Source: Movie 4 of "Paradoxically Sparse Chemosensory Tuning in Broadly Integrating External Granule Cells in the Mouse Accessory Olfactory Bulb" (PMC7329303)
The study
The authors use 2-photon GCaMP6f calcium imaging and electrophysiology to study chemosensory tuning of mitral cells (MCs) and interneurons in the mouse accessory olfactory bulb. They also test how GCaMP6f signals relate to electrical activity in MCs and external granule cells.

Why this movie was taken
It is part of the check on GCaMP6f performance. An MC in an acute slice (28-30°C) from an adult Pcdh21-Cre mouse, expressing Cre-dependent GCaMP6f (brighter when calcium rises), is whole-cell patched in voltage clamp at -70 mV and given a 10 s, 20 Hz train of 2 ms pulses to 0 mV. The main panel plots dF/F (fractional fluorescence change) against time, on a 0-40 s axis. A small image inset, top right, has a 10 µm scale bar; its red and blue colours are not explained. Imaging was at 30 frames per second; playback is labelled 4x speed. The train's start time is not marked.

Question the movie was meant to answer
Does the GCaMP6f signal of a mitral cell change around a train of depolarizing pulses, and if so with what time course and size?

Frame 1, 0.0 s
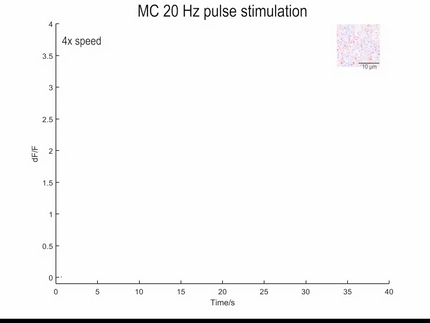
The cell here is a mitral cell, the output neuron of the accessory olfactory bulb. In the intact animal, mitral cells collect vomeronasal input through dendritic tufts in glomeruli, send spikes to the amygdala and other targets, and exchange signals with inhibitory interneurons at dendrodendritic synapses. Spikes open voltage-gated calcium channels, and the calcium that enters drives transmitter release; buffers, pumps and exchangers then clear it. GCaMP6f, restricted to mitral cells by Pcdh21-Cre, brightens as it binds that calcium.

The patch pipette takes over the cell's voltage. Each 2 ms step to 0 mV stands in for a spike, and about 200 of them arrive 50 ms apart. If clearance and GCaMP6f unbinding take longer than 50 ms, as is likely in the soma, successive calcium entries should add up. The test is how large and how fast that sum becomes, although distant dendrites and axon may escape the clamp.

For now the mitral cell appears to be at rest, with most of its calcium channels presumably closed at -70 mV. The single dF/F point lies near zero, and the inset shows only mixed speckle with no cell outline. If the inset maps fluorescence change, that speckle is probably noise around baseline. One point cannot show how stable this baseline is.

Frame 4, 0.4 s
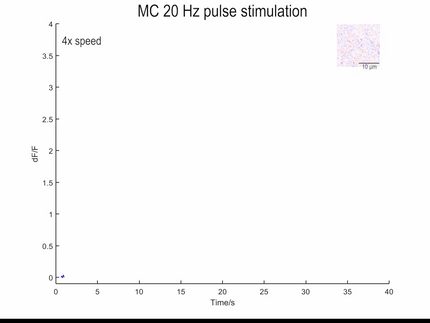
The mitral cell stays at rest, with no sign of calcium building up. Its dF/F has advanced only about a third of a second on the plot's own axis, to roughly 1 s, and wavers within a few hundredths of zero. The inset speckle reshuffles from frame to frame without gathering into a cell-shaped patch, as expected if it is noise rather than a local calcium signal.

The simplest reading is that the train has not begun, and calcium leak and extrusion are balanced at the holding potential. At 20 Hz, this stretch would have held about six or seven pulses, which would probably have started to lift the signal. A weak early response cannot be ruled out, because GCaMP6f binds calcium cooperatively and reports small rises poorly. The flat stretch is still too short to reveal slow drift or bleaching.

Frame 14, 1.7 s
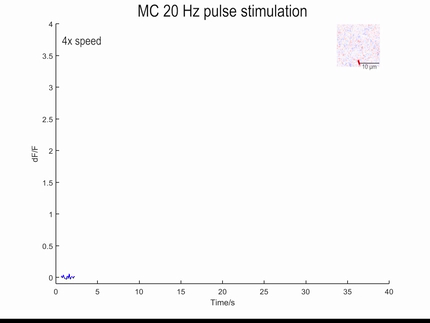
The mitral cell is still at rest, and the longer baseline makes it more likely that the train has not begun. Its dF/F now runs to about 2.2 s on the plot's axis and still fluctuates around zero, within roughly 0.05, with no upward trend. Had the pulses been arriving throughout the last 1.2 s, the cell would have received about 24 of them. Even with GCaMP6f's poor sensitivity to small rises, that much summed calcium entry should probably have lifted the trace. Calcium leak and extrusion therefore appear balanced at -70 mV.

A short, saturated streak, about 2-3 µm long, has appeared at the inset's edge, while the rest remains speckle. It could be an added stimulus or pipette marker, or a local fluorescence change in a thin process. One frame cannot decide this, and the mitral cell's trace shows no matching rise, so it is not evidence of a calcium response.

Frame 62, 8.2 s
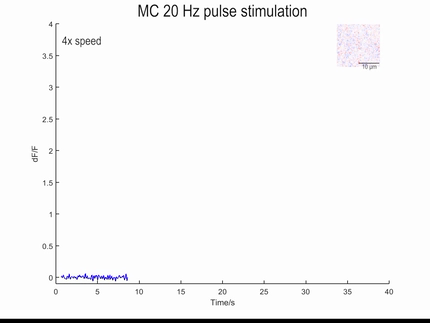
The mitral cell remains at rest. Its dF/F now reaches about 8.6 s on the plot's axis and stays within roughly 0.06 of zero, with no step, ramp or discrete transient; the last small swing is no larger than earlier noise. A train running through this interval would have delivered nearly 130 pulses, so it has almost certainly not begun.

The longer record also shows no slow drift, arguing against progressive calcium loading from a leaky, damaged cell, or strong bleaching unless the trace was corrected for it. In other recordings, many of these mitral cells fire spontaneously in slices, sometimes in bursts. Holding at -70 mV probably suppresses such firing here, leaving a quiet baseline.

The inset streak came and went at the same spot without any change in dF/F. That weakens the idea that it marks the train; a local signal or a display feature remains possible.

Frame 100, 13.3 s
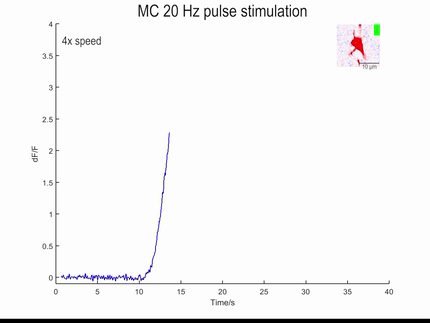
The mitral cell is now loading with calcium faster than it can clear it, almost certainly because the pulse train has begun. A block in the inset first appears at about 10.5 s on the plot's axis, as dF/F leaves baseline, and then flashes on in roughly two thirds of frames. That share fits a marker lit only in images that contain a pulse, at 20 pulses and 30 images per second. dF/F creeps to only 0.1 over the first 0.7 s or so (about 15 pulses), then climbs at roughly 1 per second to 2.3, with no plateau yet.

The slow foot fits GCaMP6f's cooperative binding (PMC5138832), with early pulses filling buffers and partly occupying the sensor before later ones brighten it steeply. Calcium release from stores or unclamped dendritic spikes could add to the climb.

The soma and its proximal processes now stand out, so the inset probably maps fluorescence change, though the soma's saturation hides differences between compartments. A bead on one thin process shows about as early as the soma, so the load is not confined to the cell body.

The earlier streak stays separate from the visible processes. It came on over 1.5 s before the first marker, went dark while the soma was climbing and then returned. It is probably local calcium activity in a neighbour's neurite rather than a stimulus marker.

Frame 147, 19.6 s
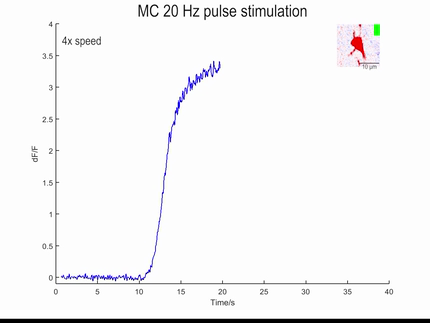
The mitral cell is still receiving pulses, but each one now adds almost nothing to its signal, so entry and clearance are close to balance. Its climb of about 1 per second slows soon after 13.6 s on the plot's axis. dF/F reaches 3.0 near 15.5 s, creeps up at roughly 0.1 per second until about 18.4 s, then stays almost flat near 3.3, after some 180 pulses.

Faster extrusion at higher calcium could produce this plateau, as could calcium-channel inactivation or GCaMP6f nearing saturation. The trace alone cannot separate these, though a delayed fall after the last pulse would favour saturation.

The larger jitter at the top is probably mostly photon noise from a brighter cell, not resolved pulse responses. The inset block keeps flashing in about two thirds of frames, without any dip in dF/F when it is off, as expected for a marker of individual pulses. The soma stays saturated in the display, so gradients within it remain hidden.

The edge streak goes dark for about 2 s and later returns while the soma stays fully lit, so it does not follow this cell's calcium load.

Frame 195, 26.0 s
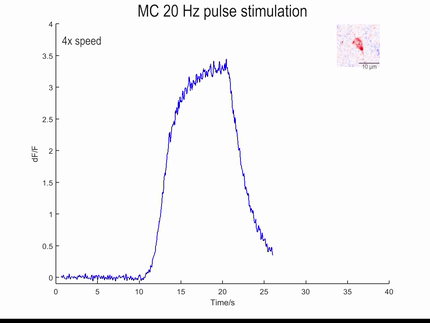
The mitral cell has stopped taking in extra calcium and is now clearing its load, because the train has ended. The flashing marker is last seen at about 20.6 s on the plot's axis, 10 s after it first appeared. dF/F, which peaked near 3.4 at 20.5 s after about 2 s of near-plateau, turns down within about 0.3 s, halves in roughly 2 s and reaches about 0.4. The fall is nearly exponential, with a time constant of about 2.4 s. So short a delay makes strong GCaMP6f saturation less likely and favours a real balance of entry and clearance at the top.

The decay is slow for GCaMP6f: after visual responses in cortical neurons its half-decay was about 0.14-0.35 s (PMC4177405). Mitral cells may simply be slow. Another one in this study, firing by itself and not broken into, cleared bursts with a time constant of about 1.5-2 s, whereas an external granule cell given the same train took about 6 s. Sensor unbinding alone is therefore unlikely to set the pace; extrusion, mitochondria and buffering, including by the sensor, probably do.

The thin processes fade before the soma, whose tapering end stays brightest. Their higher surface-to-volume ratio could speed clearance, but a weaker signal would also drop out of this display sooner. Baseline has not yet been regained.

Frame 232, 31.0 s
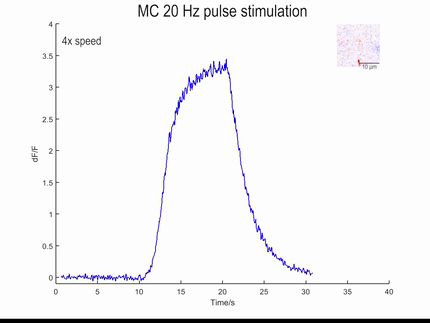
The mitral cell has cleared nearly all of its calcium load and is close to rest again. Its dF/F falls from about 0.4 to roughly 0.06 near 30.8 s on the plot's axis, ever more slowly, as expected when clearance is roughly proportional to the excess calcium left. The tail nearly continues the earlier 2.4 s exponential, at about 2.7 s, so any second, slow source such as mitochondrial release contributes little here. In other recordings, the dendritic tufts of these cells kept a very slow calcium component after spike trains (PMC4684409). No tuft can be identified in this small field, so one could still be loaded. GCaMP6f's cooperativity could also hide a small residue in the soma.

There is no rebound or new transient, so the cell shows no sign of lasting damage from the load. The soma fades to a faint patch barely above the speckle. A diffuse strip of tissue a few micrometres away is now dimmer than at the start; it began to dim before the train, so slow bleaching or focus drift is more likely than a response to it.

The small edge streak lights up again, twice, with no bump in the smooth decay. Since the soma is nearly quiet, it is probably local activity in a process, more likely a neighbour's neurite than this clamped cell, although a dim baseline there could exaggerate small changes.

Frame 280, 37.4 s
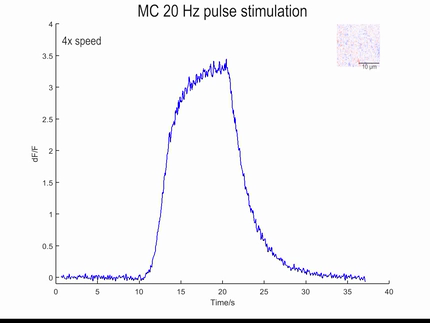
The mitral cell has returned to rest, with calcium entry and extrusion again in balance at the holding potential. Its dF/F slips from about 0.06 to zero by roughly 33-34 s on the plot's axis, about 13 s after the peak. It then fluctuates around zero to 37 s, and the last dip, to about -0.05, is no larger than the noise before the train. The soma has merged back into the speckle.

Such full recovery argues against lasting calcium overload or strong bleaching, although GCaMP6f could still miss a small residue. For this cell, pulses arriving before clearance finishes would probably add to the remaining signal, so during sustained firing the fluorescence sums activity over seconds. Sparse spikes can still show: in another mitral cell of this study, recorded without breaking in, isolated spikes each gave a bump of about 0.1.

The small edge streak returns in two bouts, of about 0.7 and 2.4 s, while the soma stays flat. That strengthens the case that it is independent of the train. A patch that stays lit for so many frames is unlikely to be random noise; activity in a neighbour's neurite fits better, though a dim baseline could exaggerate it.

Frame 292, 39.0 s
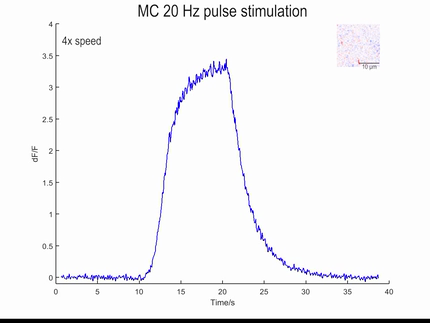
The mitral cell stays at rest, with calcium entry and extrusion still in balance at -70 mV. Its dF/F runs on to about 38.8 s on the plot's axis and stays near zero. The brief dip near 37 s reverses at once, so it was noise rather than the start of an undershoot. About 18 s after the peak there is no late calcium wave or drift, which supports full recovery within GCaMP6f's sensitivity. For this cell, the train therefore produced one large, slow and reversible signal, although a single trial cannot show how far it varies.

The edge streak is strong again, then weakens, while the soma stays flat. Because the same elongated patch brightens as a unit, independent pixel noise is a poor explanation. Local calcium activity, probably in a neighbour's neurite, fits better, although slight movement of a dim process could look similar.

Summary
The mitral cell's calcium signal reflects the balance between entry through voltage-gated channels and removal by buffers, pumps and exchangers, reported by GCaMP6f. Held at -70 mV, the cell stayed quiet for the first 10 s of the plot's axis, with dF/F within about 0.06 of zero. From about 10.5 s, when a flashing marker appeared in the inset, calcium built up because each pulse arrived before the previous load had cleared. dF/F crept to 0.1 over the first 0.7 s or so, climbed at roughly 1 per second until soon after 13.6 s, then slowed to a near-plateau around 3.3 from about 18.4 s, peaking near 3.4 at 20.5 s, while the soma and proximal processes lit up in the inset. The marker was last seen at 20.6 s, and clearance then took over within about 0.3 s: dF/F halved in about 2 s, fell with a time constant of about 2.4 s, and reached baseline by 33-34 s. The cell stayed at rest to 38.8 s, so it recovered within GCaMP6f's sensitivity.

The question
Yes. The mitral cell's GCaMP6f signal changed greatly, rising to a dF/F of about 3.4 over 10 s and returning to zero about 13 s after the peak. The 1.7 s frame shows part of the baseline, 19.6 s the rise and its near-plateau, 31.0 s the peak and most of the decay, and 39.0 s the full recovery.

The movie answers clearly for size and time course in this cell. The link to the pulses is also strong: the inset block spans the same 10 s as the rise and flashes in about two thirds of frames, as expected for 20 pulses per second sampled at 30 images per second, although no label says so. One trial, without a current trace or other frequencies, cannot show variability, single-spike sensitivity or how dF/F scales with firing rate.

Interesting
1. The response has a slow foot: roughly the first 15 pulses raised dF/F by only 0.1. Cooperative GCaMP6f binding and calcium buffers probably contribute, but this need not mean that sparse firing is hidden. In another mitral cell of this study, recorded without breaking in, isolated spikes each gave about 0.1. A 2 ms somatic pulse may bring in less calcium than a real spike, or the pipette solution may add buffer (moderately sure of the contrast, not of its cause). Comparing single spikes before and after break-in with trains of 1-40 pulses in the same cell would test this.

2. The decay is slow, about 2.4 s, with hardly any delay after the last pulse. The unbroken mitral cell cleared its own bursts in about 1.5-2 s, so slow clearance is probably not just a product of the train, while an external granule cell given the same train took about 6 s. Clearance or buffering in each cell type therefore probably matters more than sensor unbinding alone. I am fairly sure of the rates, but these are single cells. Blocking mitochondrial uptake or sodium-calcium exchange, and comparing a low-affinity dye, would separate the causes.

3. A streak 2-3 µm long at the inset's edge lights up in about a dozen bouts of roughly 0.4-3 s, before, during and after the train, at one fixed spot and not joined to the cell's visible processes (for example 1.7, 31.0 and 39.0 s). It could be activity in a neighbour's neurite or an unclamped process of this cell, but focus shifts or a dim baseline could mimic it (low confidence). Filling the patched cell with a second dye, then blocking spikes with tetrodotoxin, would help decide.

